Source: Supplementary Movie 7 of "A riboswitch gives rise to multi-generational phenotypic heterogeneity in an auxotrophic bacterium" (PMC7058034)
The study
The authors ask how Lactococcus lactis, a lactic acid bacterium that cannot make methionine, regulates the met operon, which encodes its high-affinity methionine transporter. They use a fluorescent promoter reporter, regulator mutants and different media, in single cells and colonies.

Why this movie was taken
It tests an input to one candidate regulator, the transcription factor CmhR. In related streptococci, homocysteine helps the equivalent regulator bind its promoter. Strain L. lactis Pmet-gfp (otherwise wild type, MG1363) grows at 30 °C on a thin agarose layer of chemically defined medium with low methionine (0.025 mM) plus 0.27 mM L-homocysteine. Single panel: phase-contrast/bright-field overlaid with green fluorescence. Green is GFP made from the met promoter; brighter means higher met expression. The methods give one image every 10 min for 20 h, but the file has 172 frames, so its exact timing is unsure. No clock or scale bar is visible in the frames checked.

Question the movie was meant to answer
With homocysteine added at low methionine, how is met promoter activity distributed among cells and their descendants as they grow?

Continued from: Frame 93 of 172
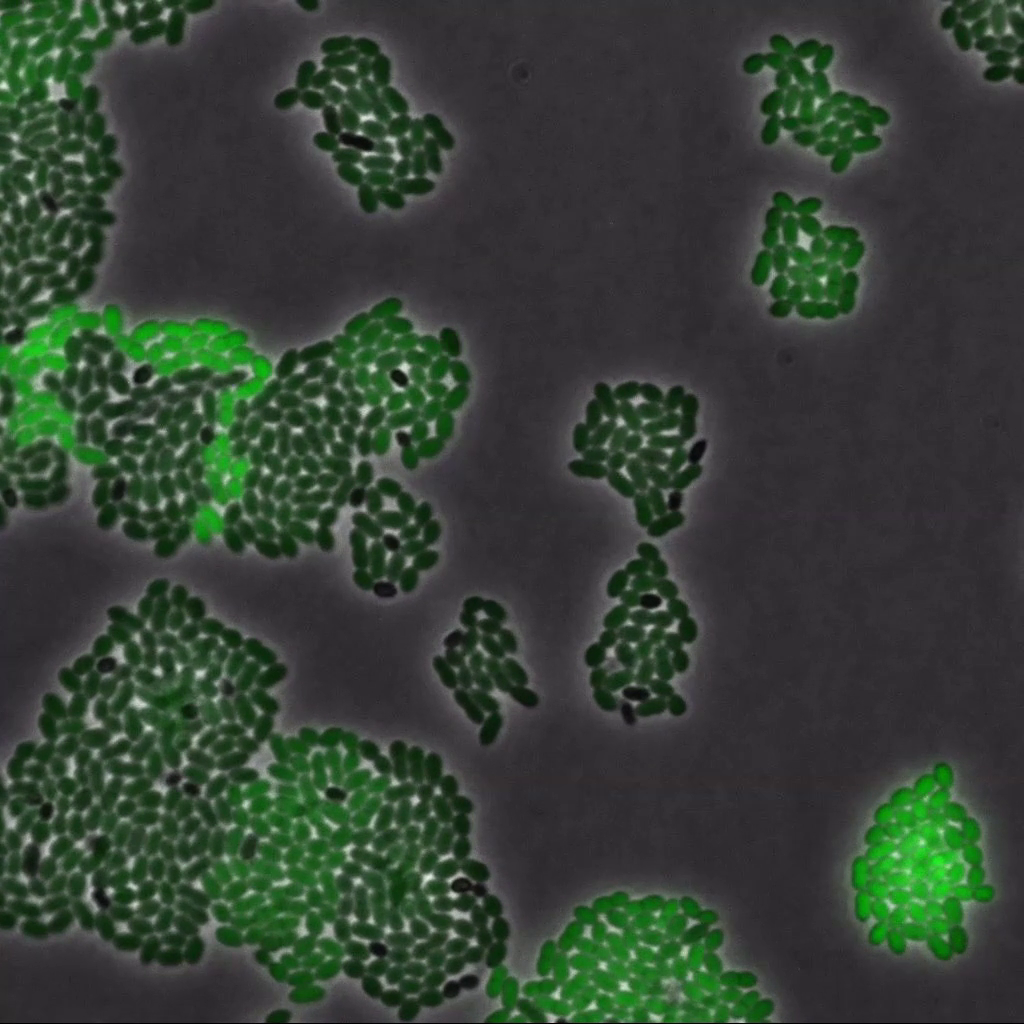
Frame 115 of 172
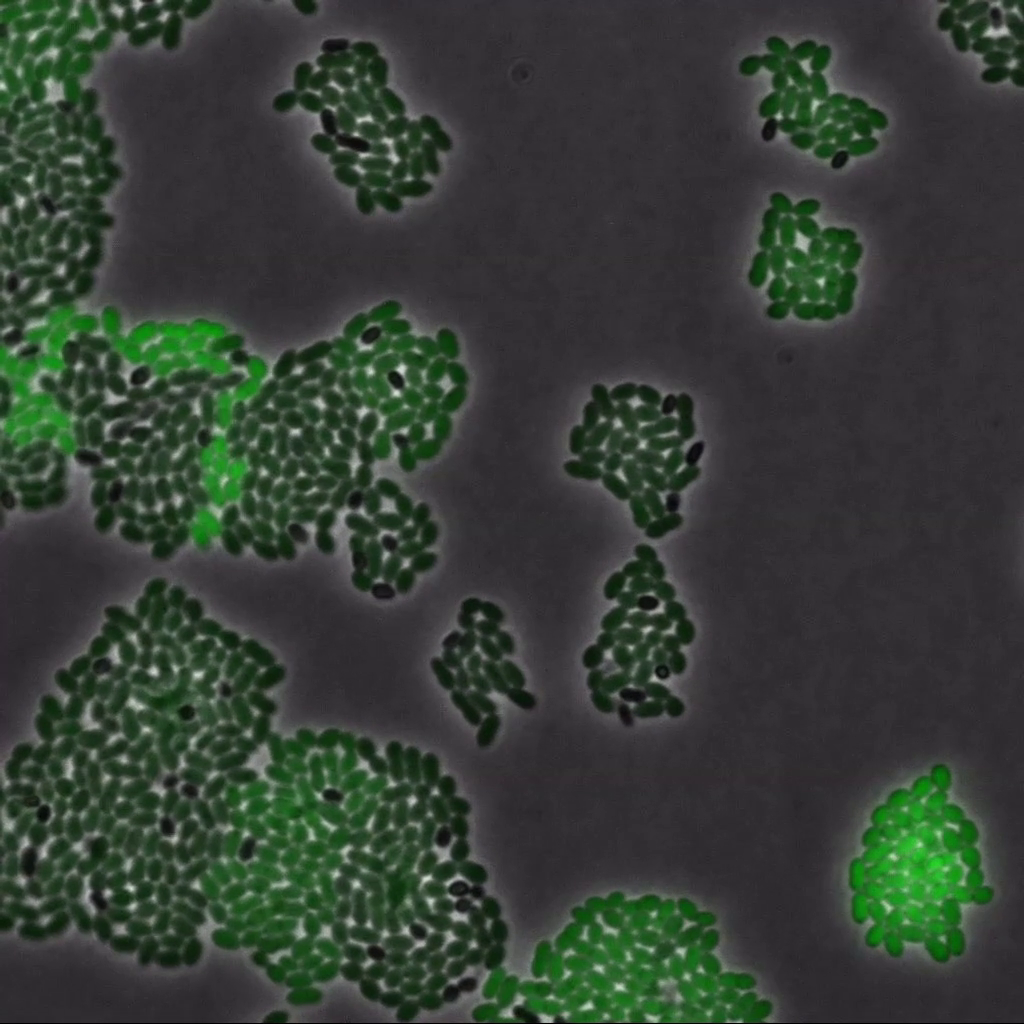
Growth arrest continues, and cells are now failing in lineages of every GFP level except the isolated bright colony and one small intermediate colony. Roughly fifteen to twenty more cells have gone dark while colony outlines barely move. Two are clearly bright-arm cells: one at the lower end of an arm lost its GFP in the first half of the interval, another near the arm's corner lost it at the end. At that corner, the cell next to it lost about half its signal within the same few frames, while the rest of the arm faded only slightly.

That abruptness rules out promoter shutdown as the direct cause, since GFP is typically stable and nothing is diluting it here; photobleaching would not single out one or two cells. Sudden membrane failure, with GFP leaking out or being quenched by acid, is more likely. The partial drop next to a full one suggests either a cell only partly failing or a cell losing the glow of its neighbour. Most failed cells keep a dense body, though one in an isolated dim colony has become a small dark ring, suggesting greater damage.

The borders between lineages persist, and no dim cell has switched on.

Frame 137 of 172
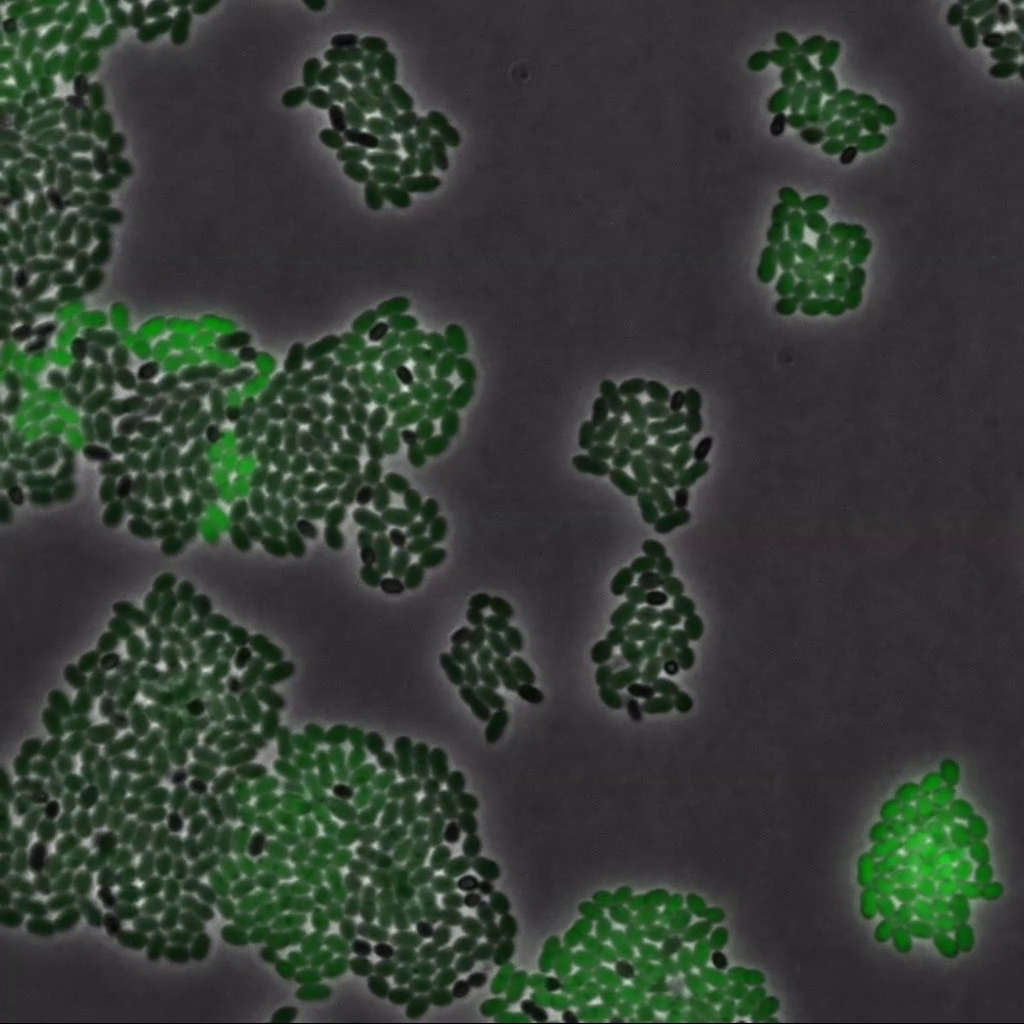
The cells remain arrested, and individual failures are now thinning even the strongly expressing lineage. Over this interval the bright-arm cell beside the corner cell lost earlier has gone dark, and so has one in the arm's narrow neck, so that strip of met-expressing cells is now broken by a dark gap. Both fail in steps and not all at once. The corner cell, already at about half its signal, stays level for some twenty frames and then falls again within a few frames. The neck cell drops by about a quarter near frame 125, holds for about ten frames and loses most of the rest over about two. Nearby cells keep their GFP, so the gap is failed cells and not a switch to low met expression. A stepwise loss fits partial collapse of internal pH followed by final membrane failure, though overlap or glow from neighbours could add to the plateau.

Roughly a dozen more cells have failed elsewhere, including several in the large intermediate colony at the field edge, which had previously lost few. Failure strikes isolated and crowded colonies alike, so crowding alone is not the cause; exhausted energy reserves are plausible. The isolated bright colony and the small square intermediate one still show no clear losses, possibly by chance.

Surviving cells fade only slightly, borders persist, and no dim cell has switched on. The lineage pattern laid down during growth is being retained, with little fresh information about promoter activity.

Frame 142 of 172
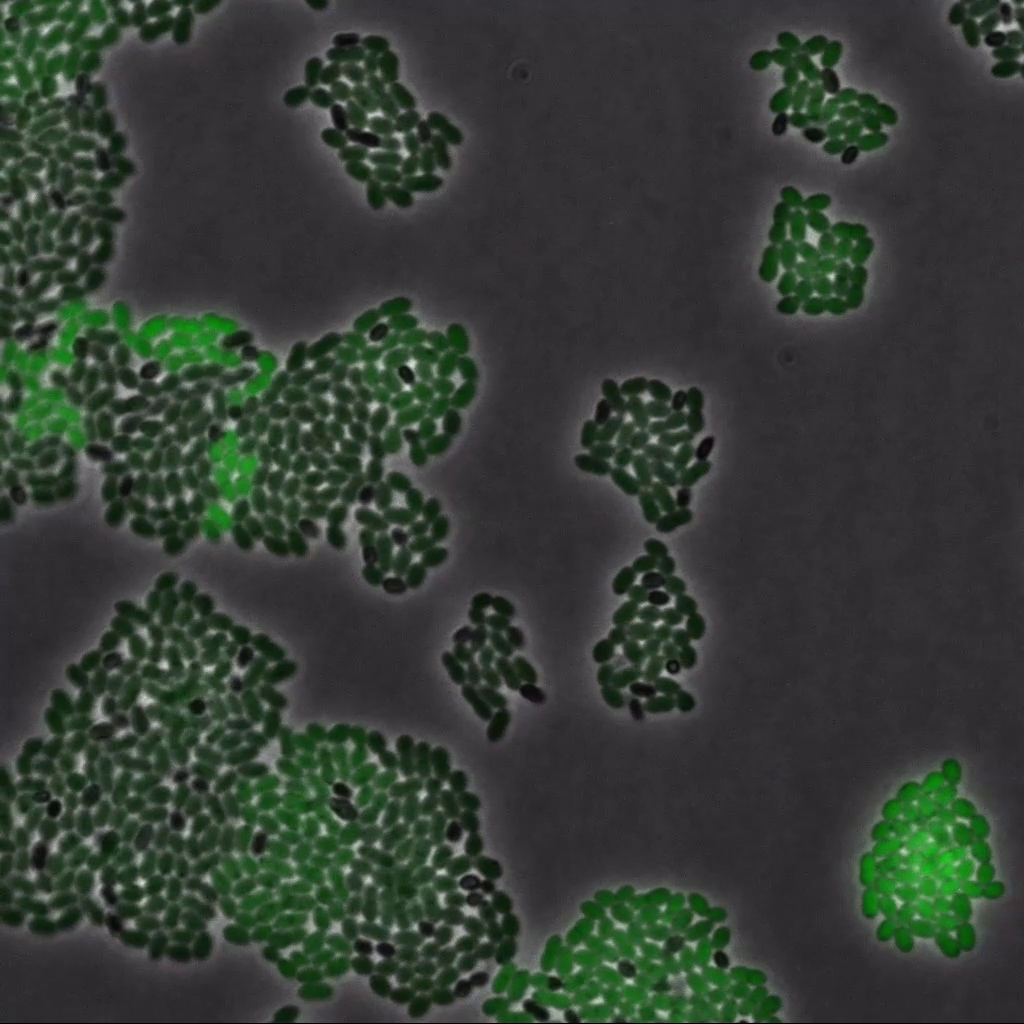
The cells remain arrested, and the only clear events are more individual failures, about half a dozen over this short interval, too few to show that the rate is rising. In the intermediate part of the large joined colony, a cell directly beside one already dark has lost its GFP within about a frame, while the other cells around it kept theirs. Adjacent cells may be sisters sharing the same reserves or damage, but chance is also possible. The other losses are scattered through dim colonies and one small intermediate colony. There, a cell that was already partly darkened is now fully dark, so not every failure is abrupt.

The lower tip of the bright arm has dimmed a little more than nearby bright cells, without a clear dark cell yet; that may be early failure or fading. The isolated bright colony and the square intermediate one still show no clear losses. Lineage borders hold and no dim cell has switched on, so the frames add nothing new about promoter control.

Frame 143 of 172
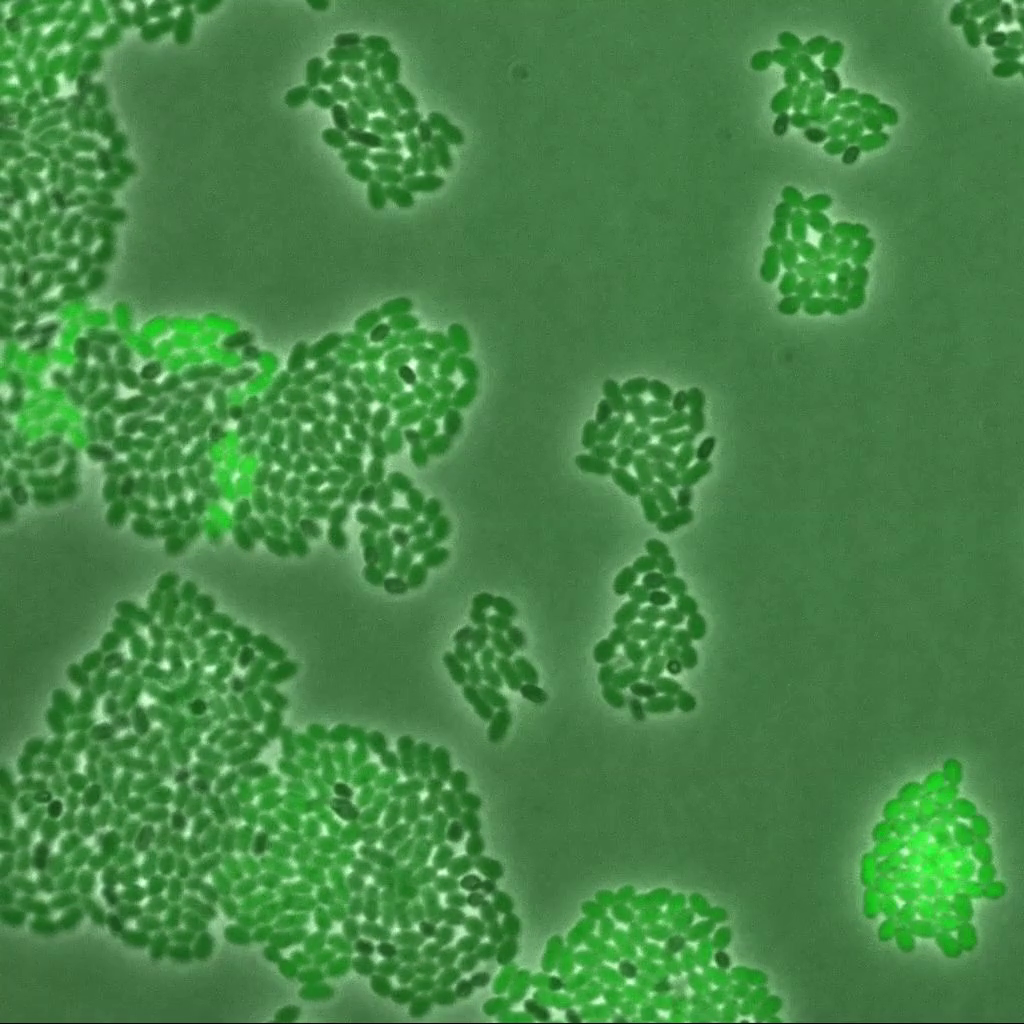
The arrested cells have not changed their met expression over this single frame. The whole field gains green signal at once, including cell-free agarose far from any colony and cells that had already gone dark, so this is a shift in illumination, detection or display and not new GFP. Induction would brighten living cells only and build up over many frames, and GFP leaking from failed cells would be strongest beside them.

Dark cells that now look greenish have therefore not recovered, and dim lineages have not switched on in response to homocysteine. The ranking survives the offset: the bright arms and the isolated bright colony still stand out, the intermediate lineages keep their borders, and the broken strip of bright cells keeps its gap. I see no clear new failure, and the lower tip of the bright arm still holds GFP. From here, only comparisons between cells within a frame are safe.

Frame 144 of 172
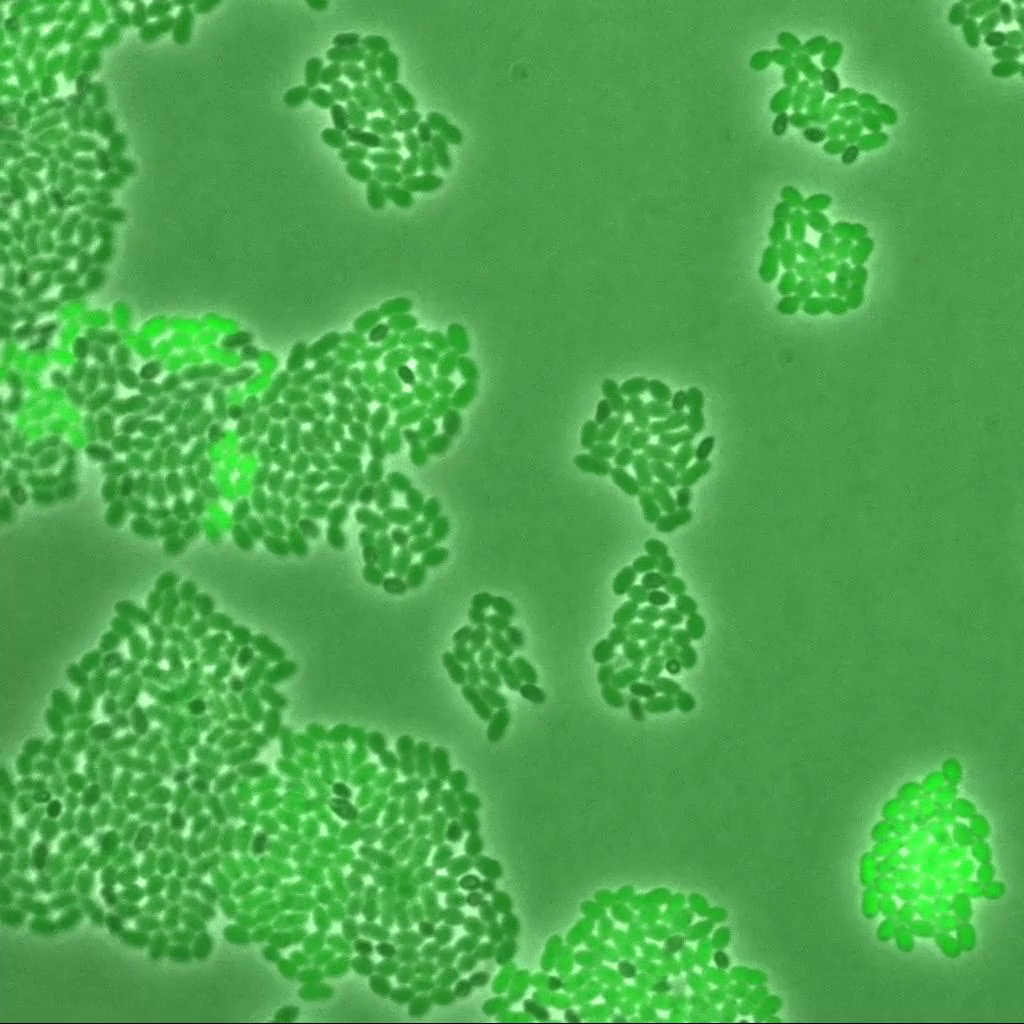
The arrested cells are still holding the met expression pattern they built during growth, with no sign of a response in this single frame. Green signal rises again across the whole field, as strongly in empty agarose as over dim colonies, and failed cells gain it too. The offset from the last note is therefore still growing, and it is not GFP synthesis or late induction by homocysteine.

The differences between lineages survive it: the bright arms and isolated bright colony stand out, the intermediate lineages remain distinguishable, and dim cells touching the bright arms stay dim. No cell has visibly moved, grown or divided. One cell beside an already dark one, at the outer edge of the large joined colony, may be starting to fail, but the shifting background makes that uncertain. The higher offset also narrows the apparent gap between dim and intermediate cells, which should not be read as their expression converging.

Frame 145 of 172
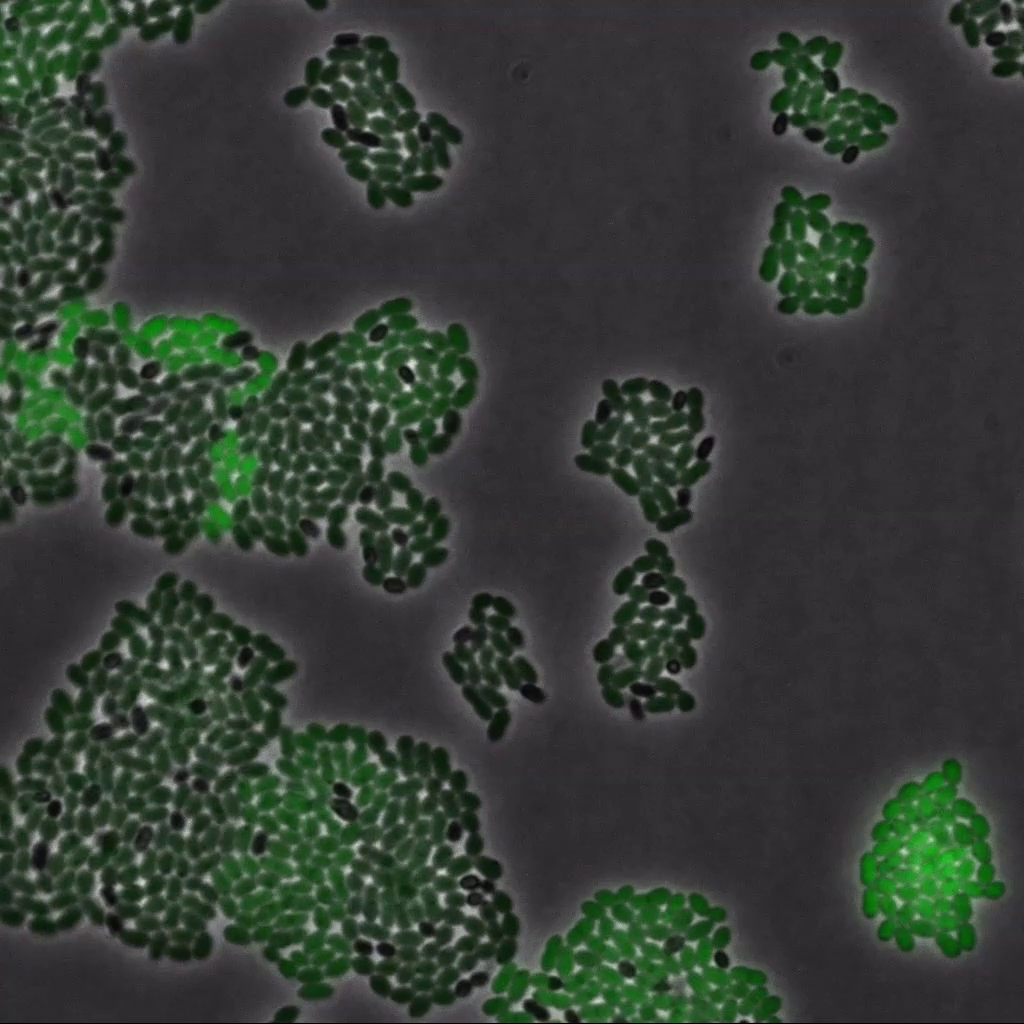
The arrested cells kept the met expression pattern they built during growth. The fall in green signal spans one frame and includes bare agarose, so it is the earlier imaging offset disappearing, not GFP loss or promoter shutdown. With it gone, the cells that had looked greenish are dark again, confirming that they never recovered.

Intact dim cells still carry a faint signal that failed neighbours and agarose lack. This fits my earlier reading that the dim level is real cellular fluorescence, whether basal GFP or autofluorescence, and that it is lost when a cell fails. Bright arms, the isolated bright colony and the intermediate lineages remain distinct, and dim cells against the bright arms have not switched on, so homocysteine has still recruited none of them.

No cell has visibly grown or divided. A few cells beside older failures, including at the joined colony's outer edge, now look darker, but the restored contrast alone could reveal earlier losses, so I would not count them as new.

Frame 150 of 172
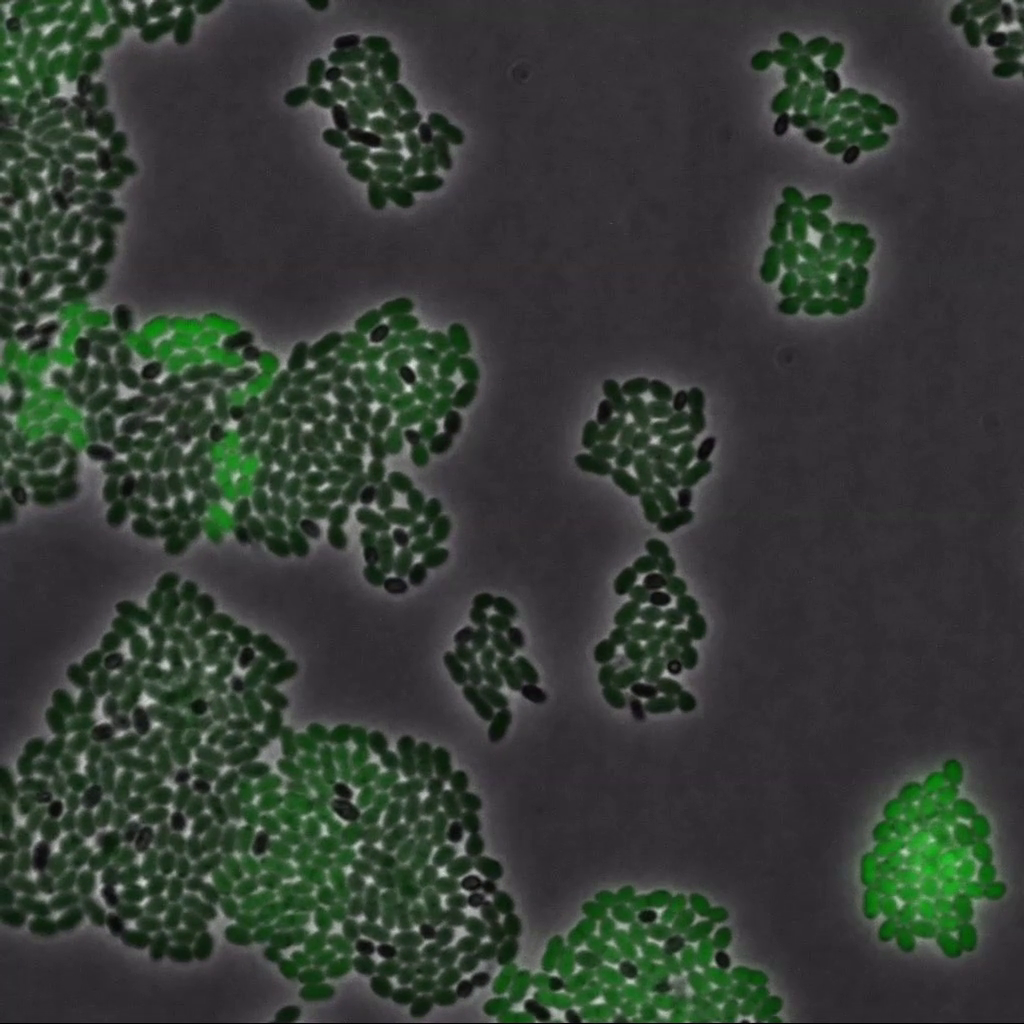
The arrested cells continue to fail individually, while the survivors keep the met expression pattern they inherited during growth. Between the two upper stretches of the bright arms, a visibly GFP-positive cell held most of its signal for the first frame and then went dark within two to three. A cell in the intermediate colony at the field edge failed within about one frame midway through the interval, and a few more were lost in dim areas, including one in an isolated colony and one beside the bright arm's lower tip. These cells mostly keep a dense outline, so sudden loss of membrane function with GFP quenching or leakage still fits.

Not every cell fails this way. In the square intermediate colony, a cell on the inner right side is now duller than its neighbours without any sudden step, which may be a slow first failure there.

The lower tip I flagged as possibly failing still holds GFP, so its dimming was probably just fading. The isolated bright colony shows no clear losses, and no dim lineage has switched on.

